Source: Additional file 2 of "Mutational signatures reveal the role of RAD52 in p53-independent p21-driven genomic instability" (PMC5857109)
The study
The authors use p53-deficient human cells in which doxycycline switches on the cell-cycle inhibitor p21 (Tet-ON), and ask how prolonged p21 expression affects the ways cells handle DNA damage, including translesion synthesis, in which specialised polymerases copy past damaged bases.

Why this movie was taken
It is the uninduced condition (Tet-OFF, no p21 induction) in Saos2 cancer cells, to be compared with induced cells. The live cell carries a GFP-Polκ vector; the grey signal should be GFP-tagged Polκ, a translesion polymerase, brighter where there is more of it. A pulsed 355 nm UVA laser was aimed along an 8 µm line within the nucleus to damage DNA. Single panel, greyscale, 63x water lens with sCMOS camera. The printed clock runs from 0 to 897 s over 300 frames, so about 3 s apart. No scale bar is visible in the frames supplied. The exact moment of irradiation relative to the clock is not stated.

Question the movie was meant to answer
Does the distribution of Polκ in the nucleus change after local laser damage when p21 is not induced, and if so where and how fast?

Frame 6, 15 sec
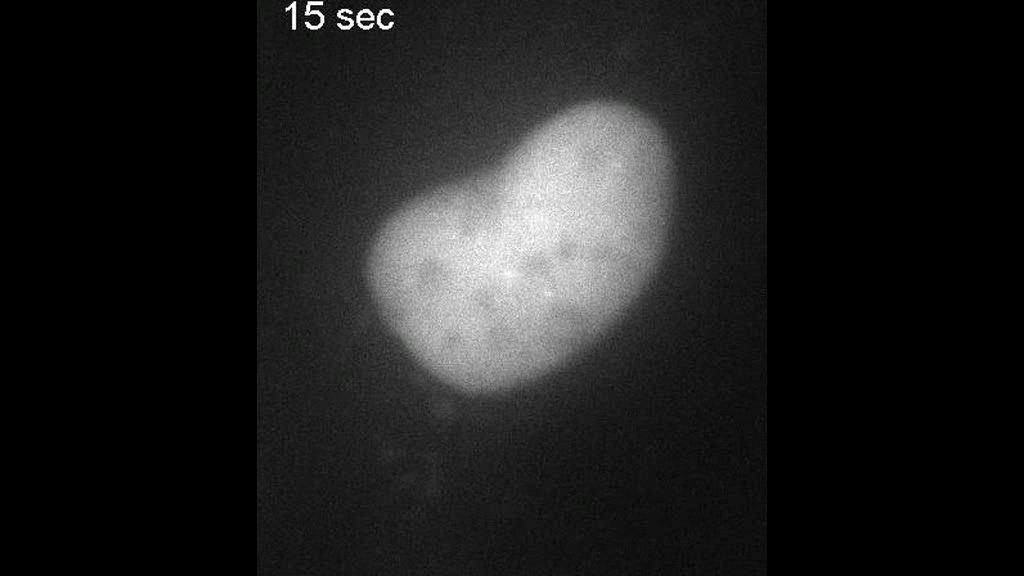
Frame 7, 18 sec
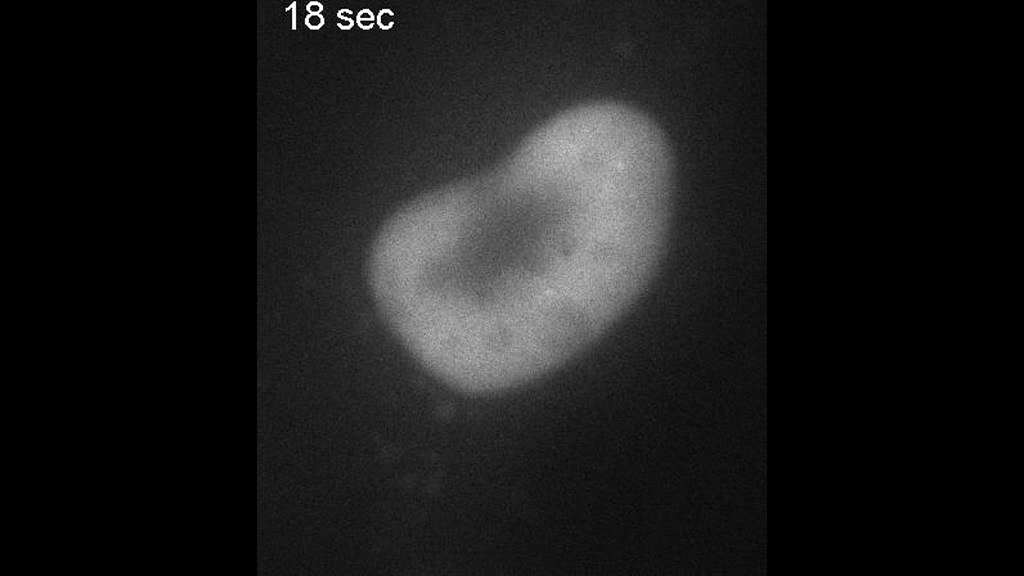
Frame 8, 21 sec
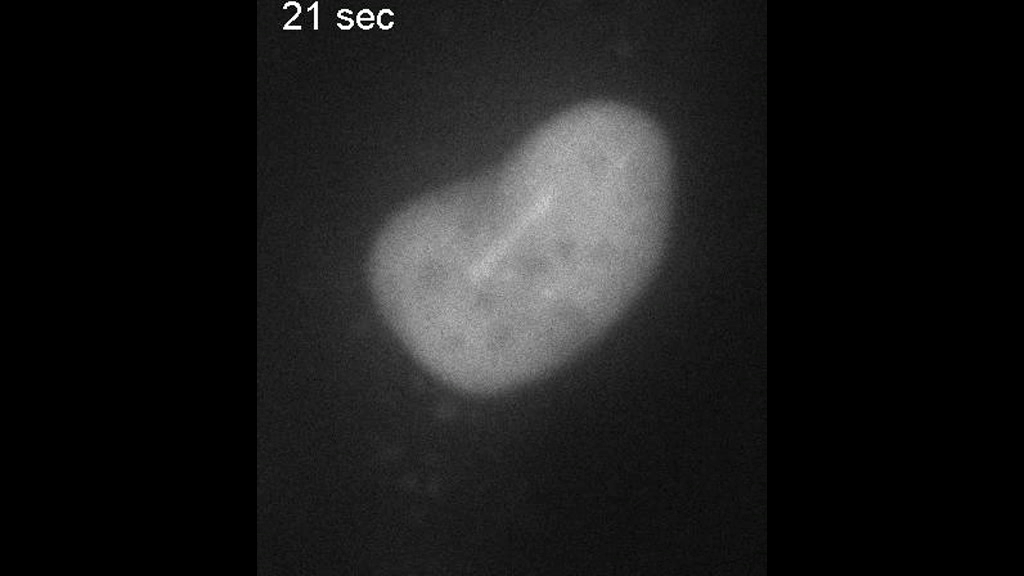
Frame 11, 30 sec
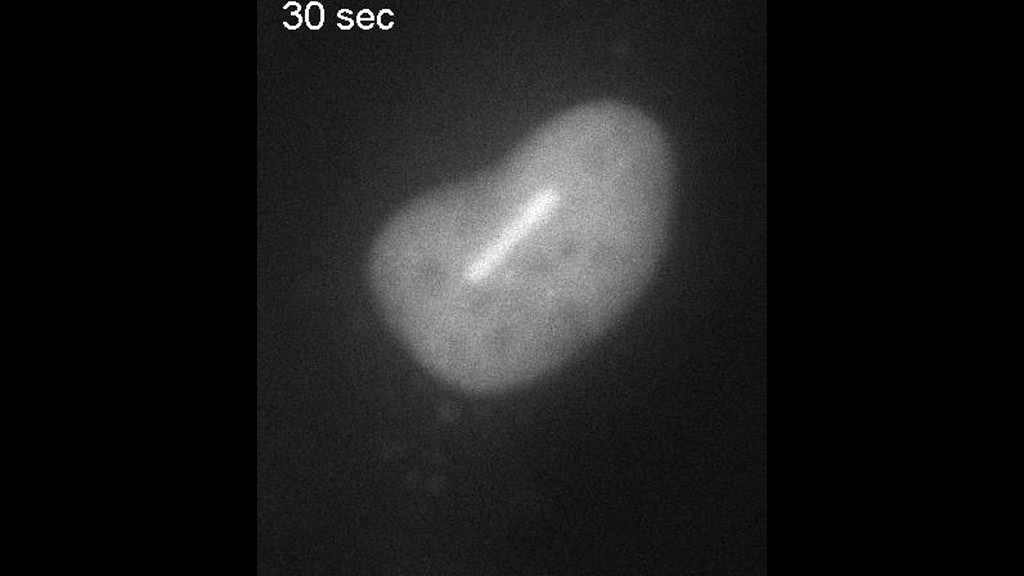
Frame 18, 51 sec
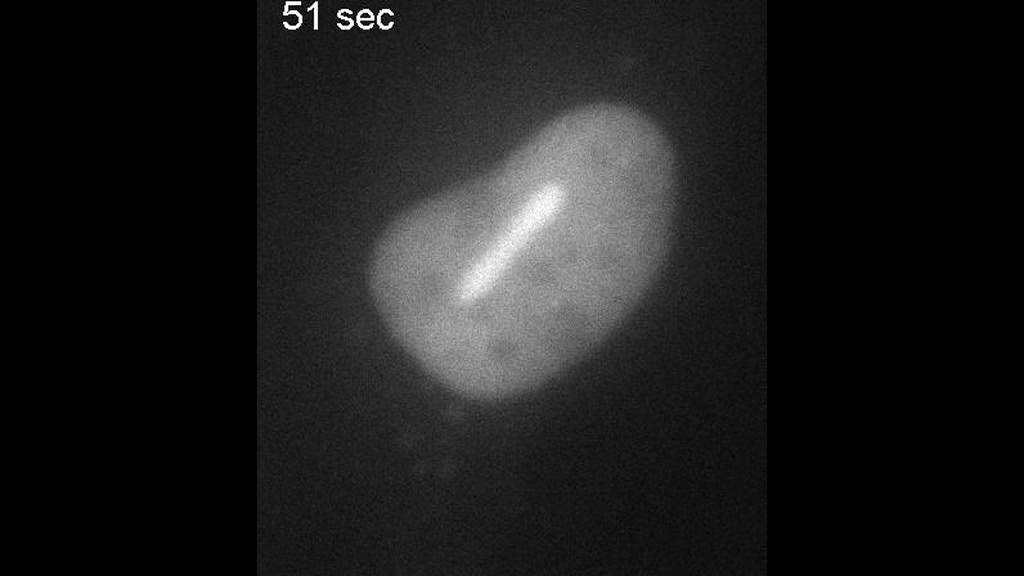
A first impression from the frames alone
Polκ is captured at the UVA line within one 3 s frame of the apparent pulse, on a line much narrower than the bleached zone. Seen: at 18 s a broad dim trough replaces the brightest part of the nucleus and no line is visible. At 21 s a thin, sharp-ended line rises above its surroundings, and it becomes the brightest nuclear structure by 30 s. Notes put about half of the eventual gain at 27 s and nine tenths by 45–51 s. Established: Polκ is usually described as recruited through PCNA and ubiquitinated PCNA, and PCNA loading at UVA tracks in other cells peaks over minutes, whereas PARP1 peaks within about a minute (PMC6284507). Inference: the first Polκ may be caught by something already present or made within seconds, such as PAR-dependent scaffolds, exposed DNA, or PCNA already loaded in an S-phase cell, with PCNA adding to retention later. Molecules captured during the pulse would be bleached and invisible, so true capture could be faster than 3 s.

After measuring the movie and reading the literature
Repair polymerase reaches laser-damaged DNA within seconds
In three of four filmed cells, a fluorescent DNA-copying enzyme was already gathering on a laser-damaged line in the first picture after the bleached one, which agrees with the fast rise in the paper's own graph and leaves open what catches the enzyme first.

The tests that would identify what first catches Polκ (GFP alone, PARP or PARG inhibition, Polκ mutants, a PCNA marker) are not in this material. What can be checked is whether the line appears as early as claimed, and it does.

In the main cell the irradiated zone drops to about half its pre-pulse share in frame 7, as a smooth trough about 145 px wide without a line. In frame 8 a line 13 px wide stands out; none of 200 pseudo-lines reaches it in either version of the control. It passes half its plateau height by 24 s and 95% at 33 s while widening to 24 px. The core overshoots its pre-pulse share by about 30% while the flanks only recover, so bleach recovery alone is excluded, although recovery overlaps the early rise. The peak is slightly clipped. Because the pulse is unlogged, the first visible line is about 3 s to almost 6 s old.

The first-frame line is present in 3 of 4 Polκ cells: Saos2 OFF, Saos2 p21-ON and Li-Fraumeni OFF. It is not detectable in Li-Fraumeni p21-ON, where 19 of 200 pseudo-lines do as well. Rad52 does not give a usable control: one movie is clipped, the other too dim to decide, and the paper's averaged Rad52 curves also rise quickly.

The wide trough needs no special biology: mobile bleached molecules spread while damage sites stay in place (inference). The proposed early, PCNA-independent capture is untested. Its main argument, that PCNA takes minutes, concerns PCNA's maximum; in laser-treated HeLa cells PCNA is visible 2-10 s after damage and XRCC1 at once. The p21-induced cells disagree: Saos2 keeps its early fraction with a lower plateau, Li-Fraumeni loses the early line. These are single cells with unknown p21 levels, and the paper's averaged curves are lower with p21 from early on.

The source paper plots this recruitment in Fig. 1e, with the bleach notch and the rise straight after it, and discusses only the effect of p21. Its supplements add nothing on this. The nearest other paper opened, PMC2039748, shows the same class of behaviour for XRCC1 and PCNA. My searches were by title and abstract only and found no seconds-scale study of Polκ. I judge this a real and ordinary observation, already in the source figure, with a mechanism that these movies cannot test.

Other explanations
1) First capture not through newly loaded PCNA (PAR-linked, direct DNA binding), about 0.25. For: Saos2 p21-ON reaches 0.38 of its plateau in the first frame against 0.33 in Saos2 OFF. Against: its absolute excess is lower (0.107 v 0.161); the Li-Fraumeni p21-ON cell has no detectable first-frame line while its OFF partner has; one cell per condition, p21 level not shown. 2) PCNA already on DNA in an S-phase cell, about 0.15. Against: no replication foci are evident before the pulse in the main cell by eye. Not tested with a marker. 3) Laser-made autofluorescence, GFP photoconversion or chromatin compaction, about 0.07. Against: no line in frame 7, growth over about 20 s, overshoot of 30%, and no first-frame line in Li-Fraumeni p21-ON under the same laser. The Rad52 movie is too dim to serve as a firm negative: real 0.070, 11 of 200 pseudo-lines reach it. No GFP-alone movie. 4) Bleach-recovery geometry alone, about 0.01: excluded by the overshoot.

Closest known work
PMC5857109 (source, opened): the same experiment and the averaged curve; differs only in not discussing the first frames. Nearest other paper opened: PMC2039748 (passages): laser-treated HeLa, GFP-XRCC1 immediate, RFP-PCNA 2-10 s later then slow; same behaviour class, different proteins. PMC6284507 (passages): 355 nm plus BrdU; PARP1 fast, PCNA maximum 4-6 min; no Polκ seen in the passages. PMC3737556 (passages): stable p21 blocks foci of Polκ and other Y-family polymerases through PCNA; fixed cells, UVC. PMC3973308 (passages; title states the result): PIP-degron proteins interfere with Polη and Polκ foci. PMC13678009 (abstract opening only, not opened): PCNA-independent Polη-RAD18 binding. What is left as new: a per-frame description of Polκ's first seconds in four cells; no new mechanism.

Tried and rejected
Automatic line finding failed in dim or clipped movies, so line ends were set by eye. A fixed core-minus-flank measure missed the off-centre Rad52 line and drifted at late times; replaced by template fits. My first reading that Li-Fraumeni p21-ON shows a weak first-frame line (z 3.3 against few pre-frames) was withdrawn after the pseudo-line control (19 of 200). My use of Rad52 as a clean negative was also withdrawn: that control's mask is loose, the movie is dim, and its bleach is deeper. In Saos2 p21-ON the uneven bleach raises pseudo-lines (max 0.080 against 0.108), so that positive is less secure. Reading the two p21 pairs as a test of PCNA dependence was rejected: one cell each, opposite answers.

